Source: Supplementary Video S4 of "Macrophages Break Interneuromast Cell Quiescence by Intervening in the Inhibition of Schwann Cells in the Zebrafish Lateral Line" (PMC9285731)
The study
The authors remove sensory organs (neuromasts) of the posterior lateral line in 3-day-old zebrafish larvae, by clipping the tail fin or by chemical-genetic ablation, and study how the remaining lateral line cells respond.

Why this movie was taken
It belongs to the fin-clip experiments with AG1478, an EGFR tyrosine kinase inhibitor, given at 3 µM right after amputation. Green is EGFP, most likely from the Et(HG7L) line used in this experiment, which labels interneuromast and mantle cells and, weakly, some supporting cells; the line is not named for this video. Single panel. The text says light-sheet microscopy. The cut edge is probably toward the bottom, as stated for the companion videos. The printed clock runs from 00:00:00 to 05:24:00 (h:min:s), about 6 min per frame over 55 frames; time after amputation at the start is not stated. Scale bar 25 µm. White arrowheads and other symbols are author annotations.

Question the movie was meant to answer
How do the labelled lateral line cells behave over several hours after amputation when EGFR signalling is inhibited?

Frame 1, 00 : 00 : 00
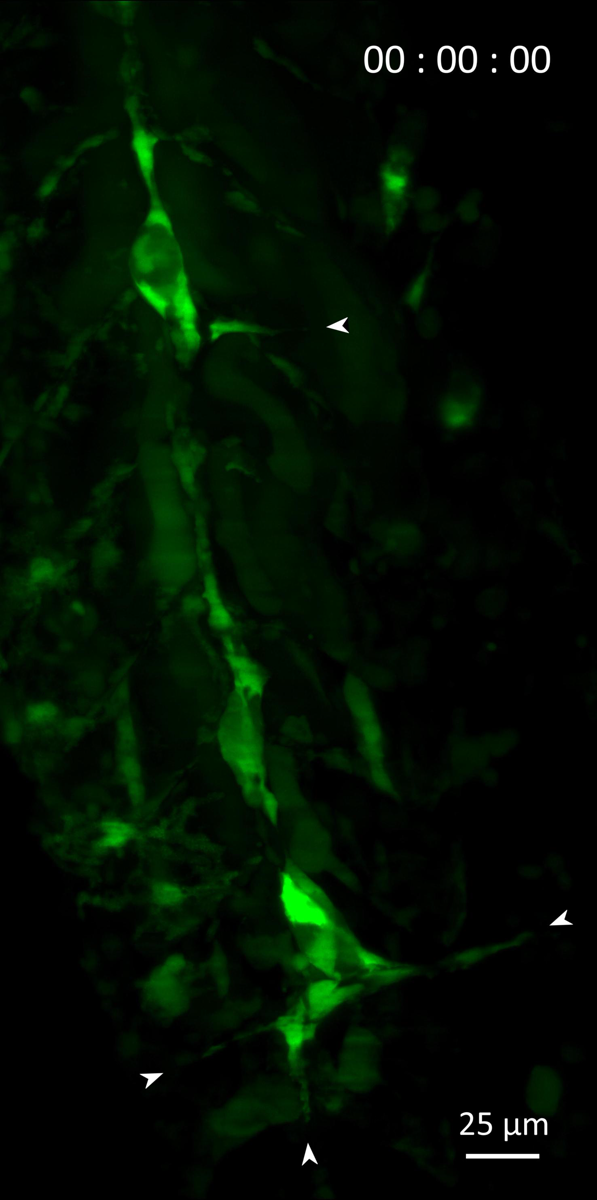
The labelled cells are the posterior lateral line's epithelial cells in the tail, probably interneuromast cells, with EGFP in their cytoplasm. In an intact larva, these slender cells form a chain linking neuromasts, the organs whose hair cells sense water movement. Mantle cells surround each neuromast, and supporting cells can replace lost hair cells. From other work, interneuromast cells are also held-back progenitors: ErbB signalling in Schwann cells, driven by neuregulin from the lateral line nerve, keeps them from proliferating and forming extra neuromasts [PMC3957165]. AG1478 blocks EGFR and can also inhibit related ErbB receptors, so it could release that restraint, alter motility, or both. The movie asks how the remaining cells behave after amputation under this block.

At the start, the chain is thin, stretched and interrupted. Two gaps, where little or no EGFP rises above the neighbouring tissue, separate an upper swollen body, a middle stretch ending in a second swollen body, and a compact terminal group toward the presumed cut edge. The gaps could be real breaks or very thin cells. The terminal cluster could reflect migration, proliferation or their original arrangement. It extends long, thin processes sideways and distally, one reaching roughly 50 µm, and a cell at the base of the upper swollen body also has a side process. These probably explore the surrounding tissue, but one frame cannot show whether they are growing. No organized neuromast rosette is evident.

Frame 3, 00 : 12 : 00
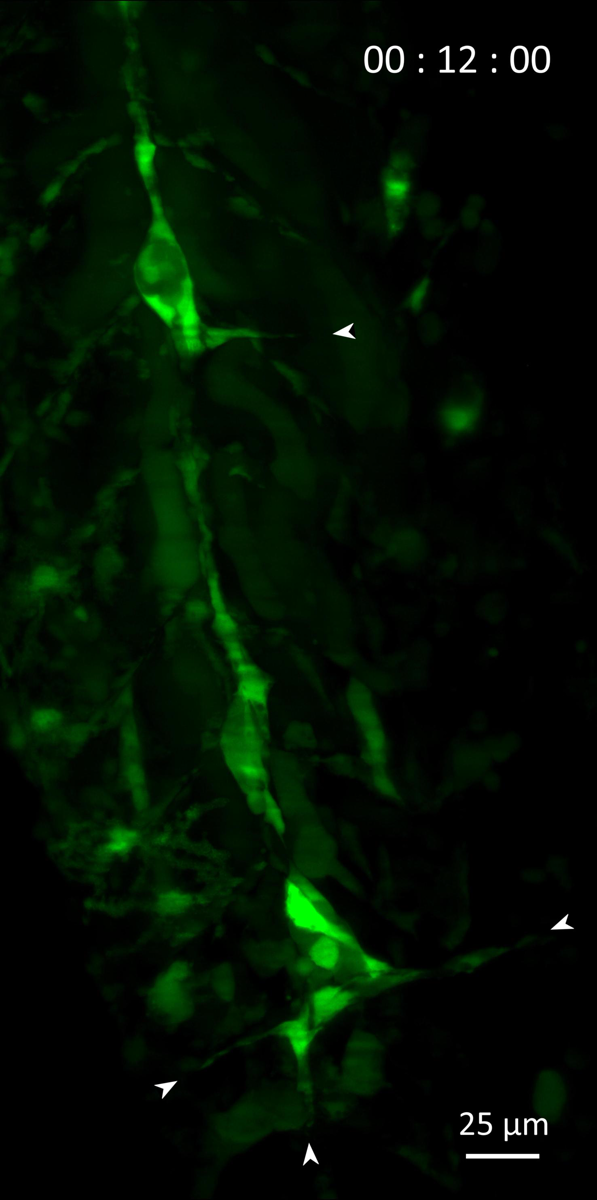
One cell inside the compact terminal group changes shape within minutes: the elongated, angular body below the brightest cell draws into a smooth sphere about 9 µm across, mostly between 6 and 12 min, while its neighbours stay stretched. This is probably rounding before mitosis, in which the cortex stiffens and the cell loosens its attachments. Early apoptosis or simple contraction could look the same, so the test is whether it splits in two, fragments or spreads out again. A division would show that this group can still proliferate under AG1478, but not that the drug caused it.

The long processes at the end of the group persist with little net change in length, so these cells still sustain extensions under the inhibitor without yet advancing; the slight shift of the whole tissue is drift. Farther up, the side process now joins its cell body visibly, supporting its origin from the chain.

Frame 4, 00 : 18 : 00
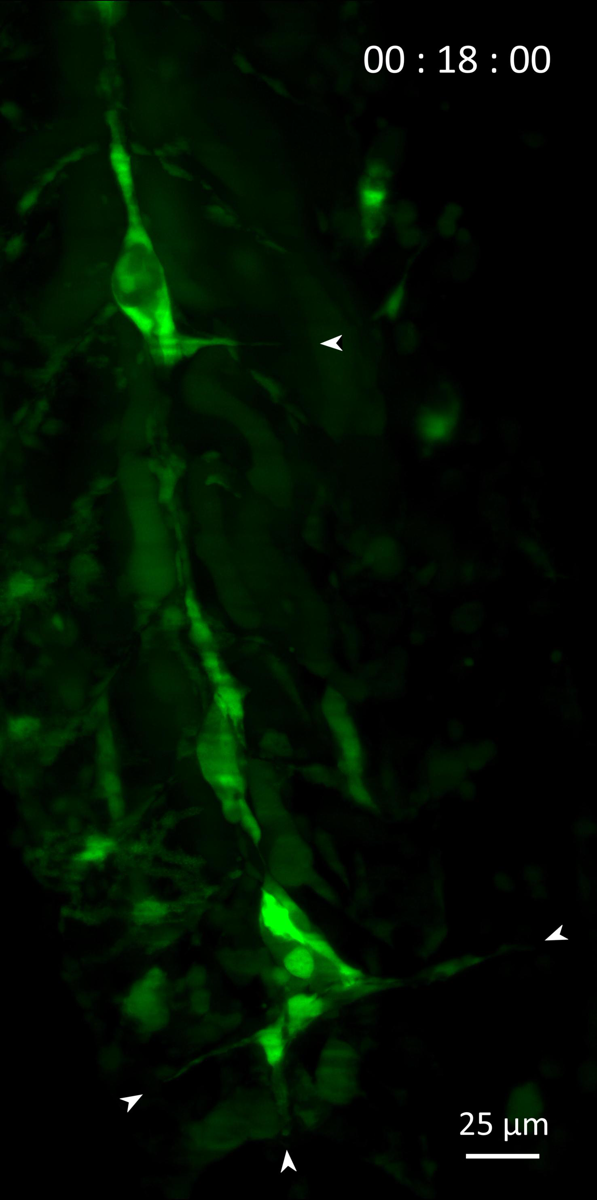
The rounded cell in the terminal group holds its shape: it is still a smooth, single sphere about 9–10 µm across, with no cleavage furrow, blebs or fragments. The rounding has therefore been completed and is being maintained, as expected if the cell is held in prophase or metaphase while its spindle assembles. Its EGFP fills the body fairly evenly with no visible nuclear outline, which fits nuclear envelope breakdown but only weakly, because free EGFP also enters nuclei. Lasting one more interval without breaking up makes rapid apoptotic fragmentation a little less likely, but doesn't exclude a slower death or a contracted cell.

The neighbouring cells stay stretched around it. The group is still set apart from the lower swollen body above it, with at most a faint line crossing the gap. The lateral and distal processes keep about the same reach once tissue drift is discounted, so under AG1478 these cells hold their extensions without pulling their bodies forward over these 6 minutes.

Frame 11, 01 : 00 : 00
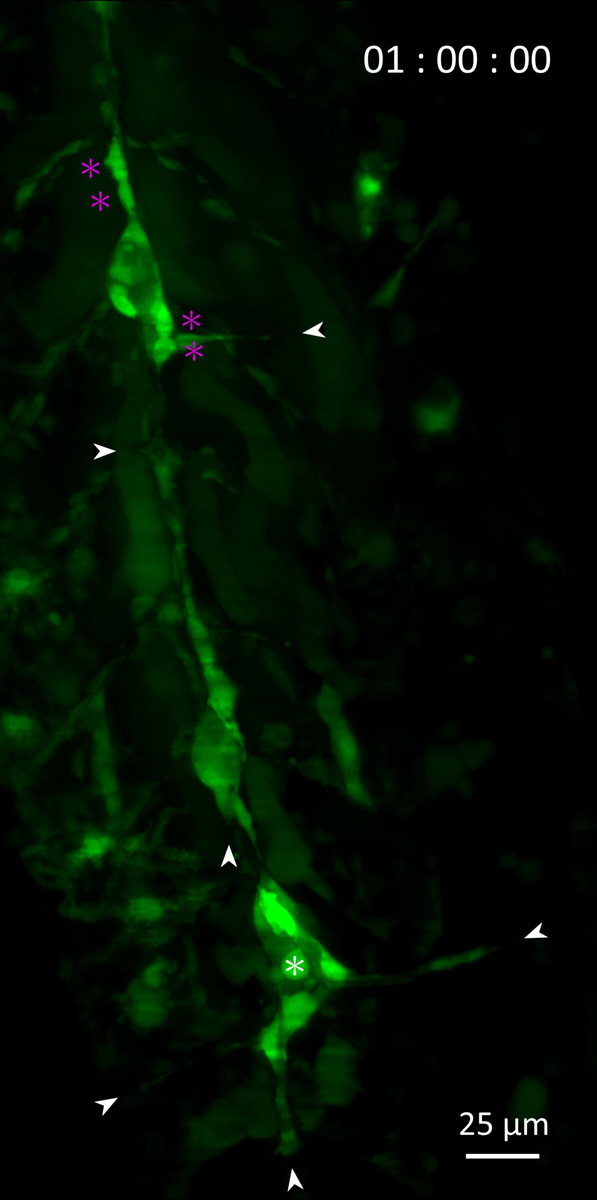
Interneuromast cells are dividing under AG1478. In the upper chain, one cell shortens and thickens at 30–36 min, and by 48 min a narrow constriction separates two compact bodies. A second cell, at the base of the side process, rounds by 48 min and is a pair by 54 min. Both pairs lie along the chain and stay within it, and the first is already stretching out again by 60 min. This sequence strongly favours mitosis over death. Released ErbB restraint is one possible cause, but in intact larvae extra interneuromast proliferation appeared only 14–24 h after the drug was added [PMC3957165], and the time since treatment is not stated here. Amputation alone could also prompt it.

The side process shrinks and fades as the cell at its base rounds, then lengthens again after division, probably because mitotic cells dismantle and rebuild protrusive actin.

The terminal group's rounded cell remains a single body, still bright around the authors' asterisk. It has stayed round for about 48 min, twice as long or more than the dividing cells above, so it is either slow in mitosis or rounded for another reason. At the distal end, the process pointing toward the presumed cut edge thickens and gains a swollen tip, while the main bodies barely advance. Above the group, the lower swollen body sends a fine spike into the gap from about 48 min, which the authors mark, as if reaching for the terminal cells.

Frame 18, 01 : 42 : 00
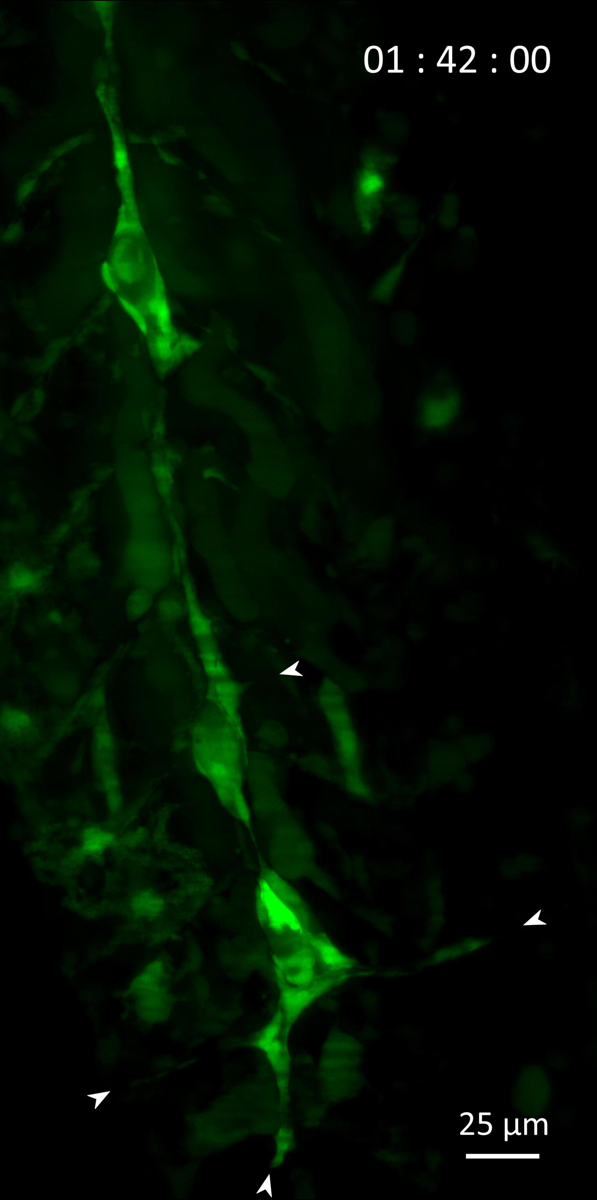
The chain keeps dividing under AG1478, and its daughters return quickly to stretched shapes. The terminal group's rounded cell finally divides: after about 48 min as a single sphere it is two-lobed by 66 min, and the daughters move apart and turn in line with the group over the next 12 min. By 84 min they have respread into broad, irregular bodies. The early rounding was therefore mitotic, though unusually long. The upper flank cell is compact by 66–72 min and a closely apposed pair by 84 min, a much shorter rounding. Its daughters have flattened along the upper swollen body by 102 min.

The chain also begins to close its gaps. The spike from the lower swollen body becomes a hair-thin thread that reaches the terminal group at about 84–96 min. In the upper gap, the middle stretch pushes faint material toward the upper swollen body from about 90 min but does not yet clearly join it. Protrusions may thus be restoring continuity, although an existing thin link could also be filling with EGFP.

The upper side process does not persist: it shortens to a blunt stub between 72 and 84 min. The distal process keeps its thickened tip, but the main bodies still do not advance, perhaps because extensions lack stable anchorage or EGFR-dependent traction.

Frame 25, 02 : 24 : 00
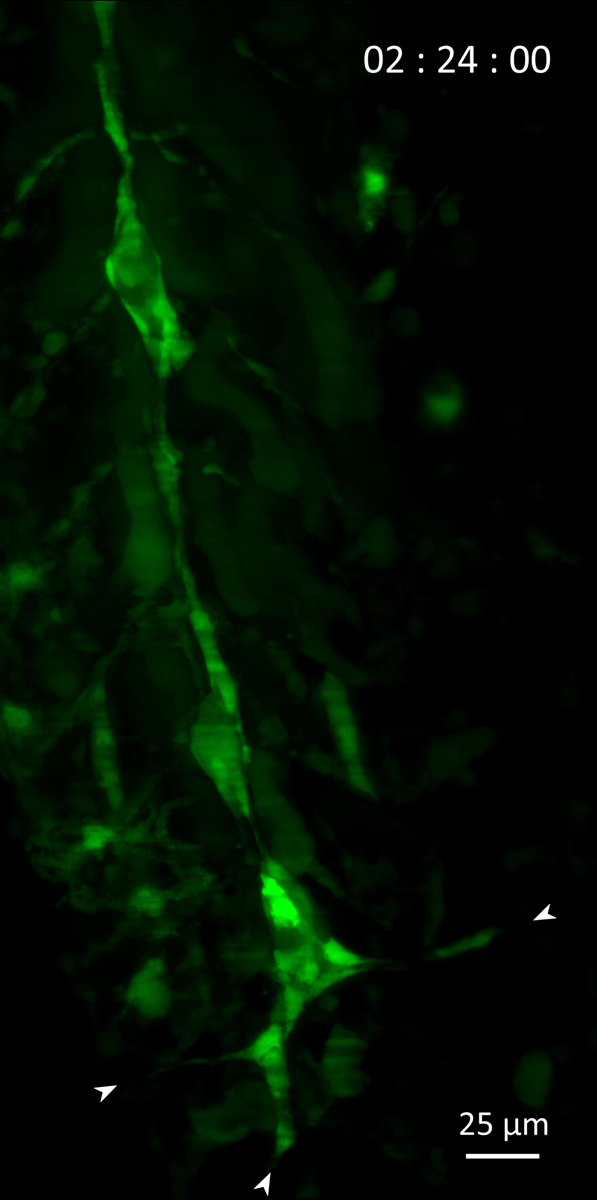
The chain reconnects across its upper gap: thin material from the middle stretch meets the base of the upper swollen body at about 1:54–2:06, leaving a faint, continuous strand by 2:24. Interneuromast cells elsewhere move to reseal breaks left by ablation [PMC4823859], so this is probably repair by protrusion, although EGFP filling an unseen link would look similar. AG1478 does not prevent it here.

No new rounding-and-splitting sequence is evident, but the cells still extend and withdraw processes. The upper swollen body's base sends a sharp spike sideways by 1:54–2:00, then draws it into a blunt bump by 2:12, probably actin-driven extension that failed to gain lasting adhesion.

In the terminal group, EGFP-filled cytoplasm swells at the base of the lateral process opposite the longest one, peaking around 2:00. By 2:12–2:24 that base has narrowed and the process, previously faint and broken-looking, is traceable as a continuous thread, so cytoplasm may have flowed into it. The longest process does the reverse: the thread joining its base to an outer spindle-shaped swelling fades out by about 2:12–2:24. The spindle may be a separate cell or the stranded end of a process. The distal process reaches slightly farther around 1:54–2:00, then shortens, and the main bodies make little net advance.

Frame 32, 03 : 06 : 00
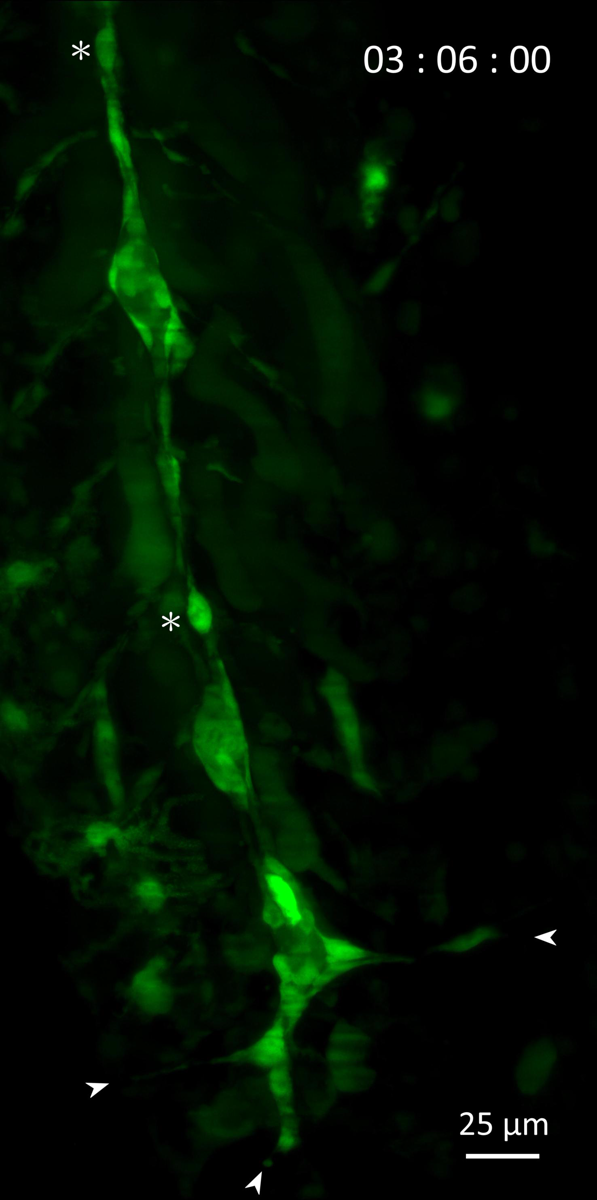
The chain has resumed dividing under AG1478, so the previous interval was a pause in division. Just above the lower swollen body, a stretched cell gathers into a compact oval about 15 by 8 µm, mostly between 2:36 and 2:54, and thin strands still join it to the chain. A cell near the top also shortens and thickens from about 2:54. Both are probably entering mitosis, as the authors' asterisks suggest, but neither has split. At the upper swollen body, the authors mark one cell at 2:30–2:42 and two daughters by 2:48; their symbols obscure the cleavage, so I rely partly on their call.

These sites are well separated along the chain, so proliferation is not confined to the terminal group. That could reflect a chain-wide release of ErbB restraint or a spreading injury signal.

The repaired upper link also strengthens: between 2:30 and 2:54 the faint strand becomes a bright, broad one, probably as cell bodies push EGFP-filled cytoplasm into it, though it is thinning again by 3:06. The lateral and distal processes persist with only small changes in reach, the outer spindle stays detached from the pointed base of the longest process, and the terminal bodies still do not advance.

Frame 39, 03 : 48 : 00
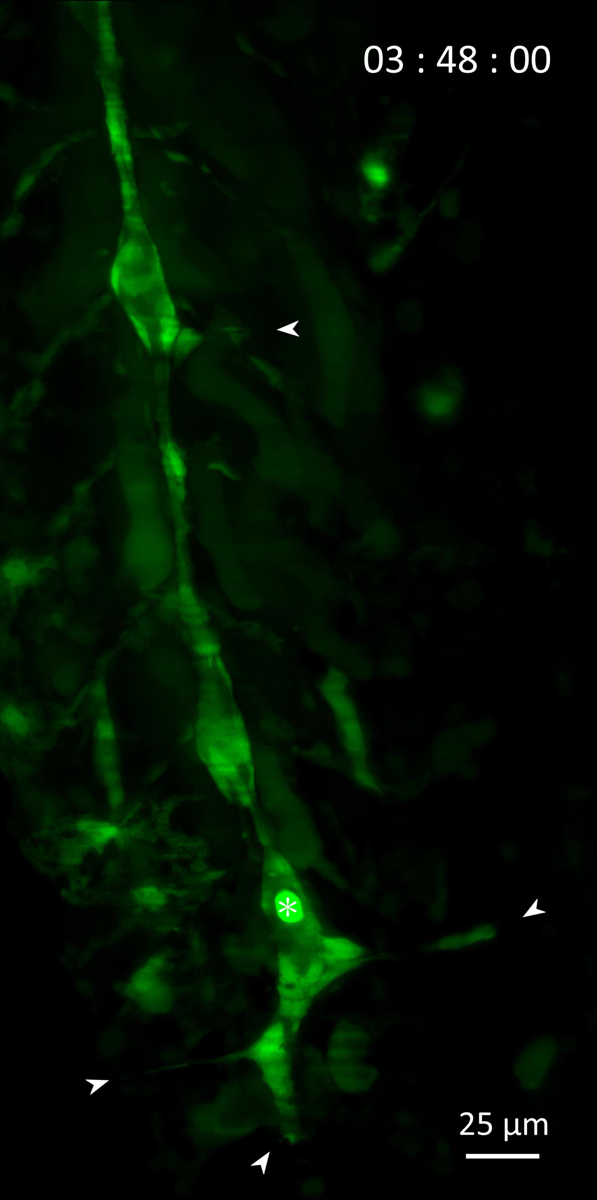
The chain completes the divisions it had begun: both suspected mitotic cells split, confirming the earlier reading. The cell near the top is two small bodies by 3:12, and the oval above the lower swollen body is an end-to-end pair by 3:18. Both sets of daughters lie along the strand and have stretched back into it by 3:36, so these divisions add cells without leaving a break where they occur. The authors also mark a division in the upper swollen body, but its cleavage is hard to distinguish. Meanwhile the repaired link below that body stays thinner than at 3:00, while the strand between the lower swollen body and the terminal group grows broader and brighter.

The terminal group's brightest cell now rounds up: a bar about 18 µm long through 3:24, it shortens at 3:30 and is a compact oval about 11 by 8 µm by 3:42–3:48. It is probably entering mitosis, though it has not split.

The distal process draws in by roughly 10 µm by 3:30 and its tip forks briefly at about 3:30–3:42, as if the leading cell were losing its hold ahead. The upper swollen body shows a faint streak beside its base by 3:48. The terminal bodies still do not advance, so under AG1478 these cells sustain proliferation and probing without evident collective migration.

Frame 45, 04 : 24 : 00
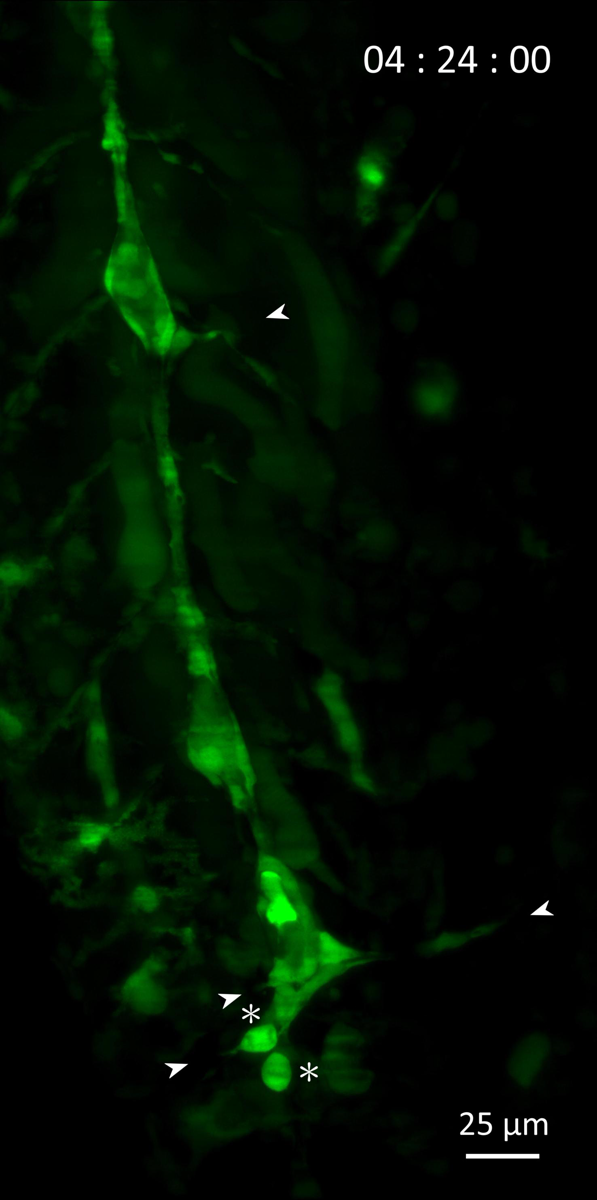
The terminal group keeps proliferating, and its leading cells now give up their protrusions to round up. The bright oval becomes two closely apposed bodies by 3:54, confirming its mitosis. By 4:12 the daughters have irregular outlines and remain inside the group.

At the distal end, a boundary appears by 4:06 between the cell bearing the lateral process and the one bearing the distal process, so the two processes belong to separate cells. Both are compact by 4:12 and about 13 by 9 µm by 4:24. The distal process, already shortened, disappears and the lateral one shrinks to a short spike, probably as their actin is redirected to a mitotic cortex. The group's distal reach falls by several micrometres as a result. The authors' asterisks suggest two cells entering mitosis; neither has split, and the lower one looks barely connected.

Meanwhile, the upper swollen body's base sends out a sharp spike by 4:12 that lengthens toward a bright bead by 4:24; a faint streak already lay in its path, so part of its apparent length may belong to that. Protrusion therefore stops locally, not chain-wide. The link below this body, which had filled out again around 4:00–4:06, is fading at its upper end by 4:24.

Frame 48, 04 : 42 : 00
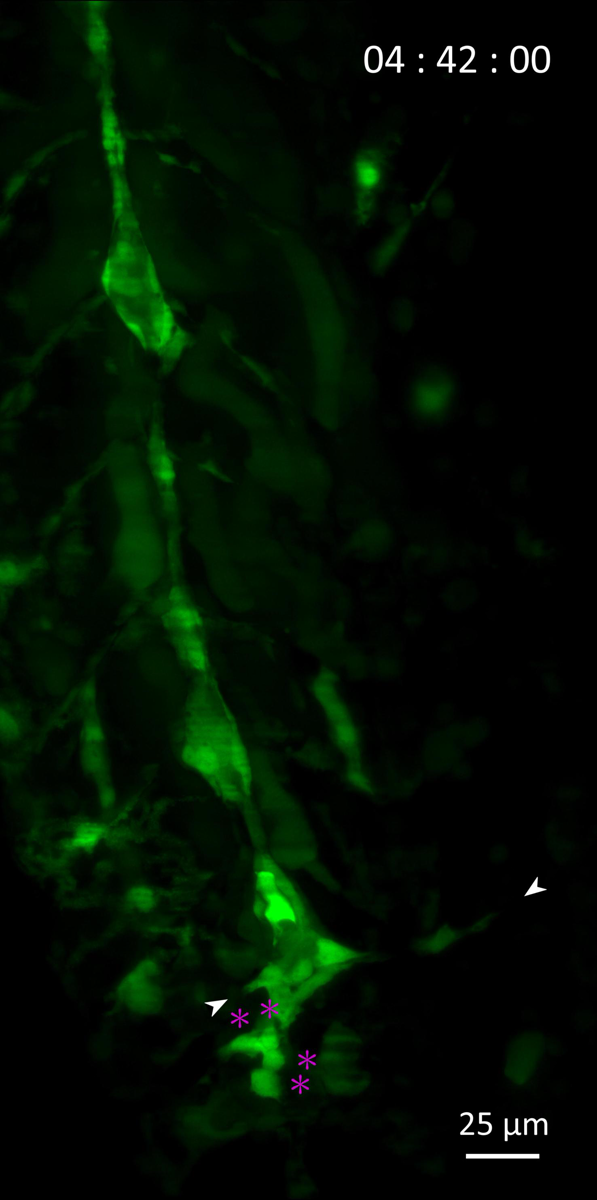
Both leading cells of the terminal group complete mitosis under AG1478 within the same 6 minutes, confirming that they had withdrawn their protrusions to divide. By 4:30 the upper cell is two separated bodies lying across the chain and the lower is a pair stacked along it. This near-synchrony could reflect a shared cue, but two neighbours could also coincide by chance.

The daughters respread fast. By 4:36 the outer upper daughter has elongated outward toward where its mother's lateral process had been, and by 4:42 it tapers to a point, probably as actin returns from the mitotic cortex to protrusion. A faint detached streak lies beyond it, perhaps a remnant of the mother's process. The lowest daughter separates from its sister at 4:36 but touches it again by 4:42, so the once barely connected end stays with the group. Division therefore adds cells at the distal end without clear forward migration.

Higher up, the chain loses its repaired link: from 4:30 the strand below the upper swollen body draws back toward the middle stretch, and by 4:36–4:42 little or no labelled cytoplasm crosses the gap. Continuity there was not stable, although a very thin connection could remain. The upper side process also withdraws to a stub by 4:42.

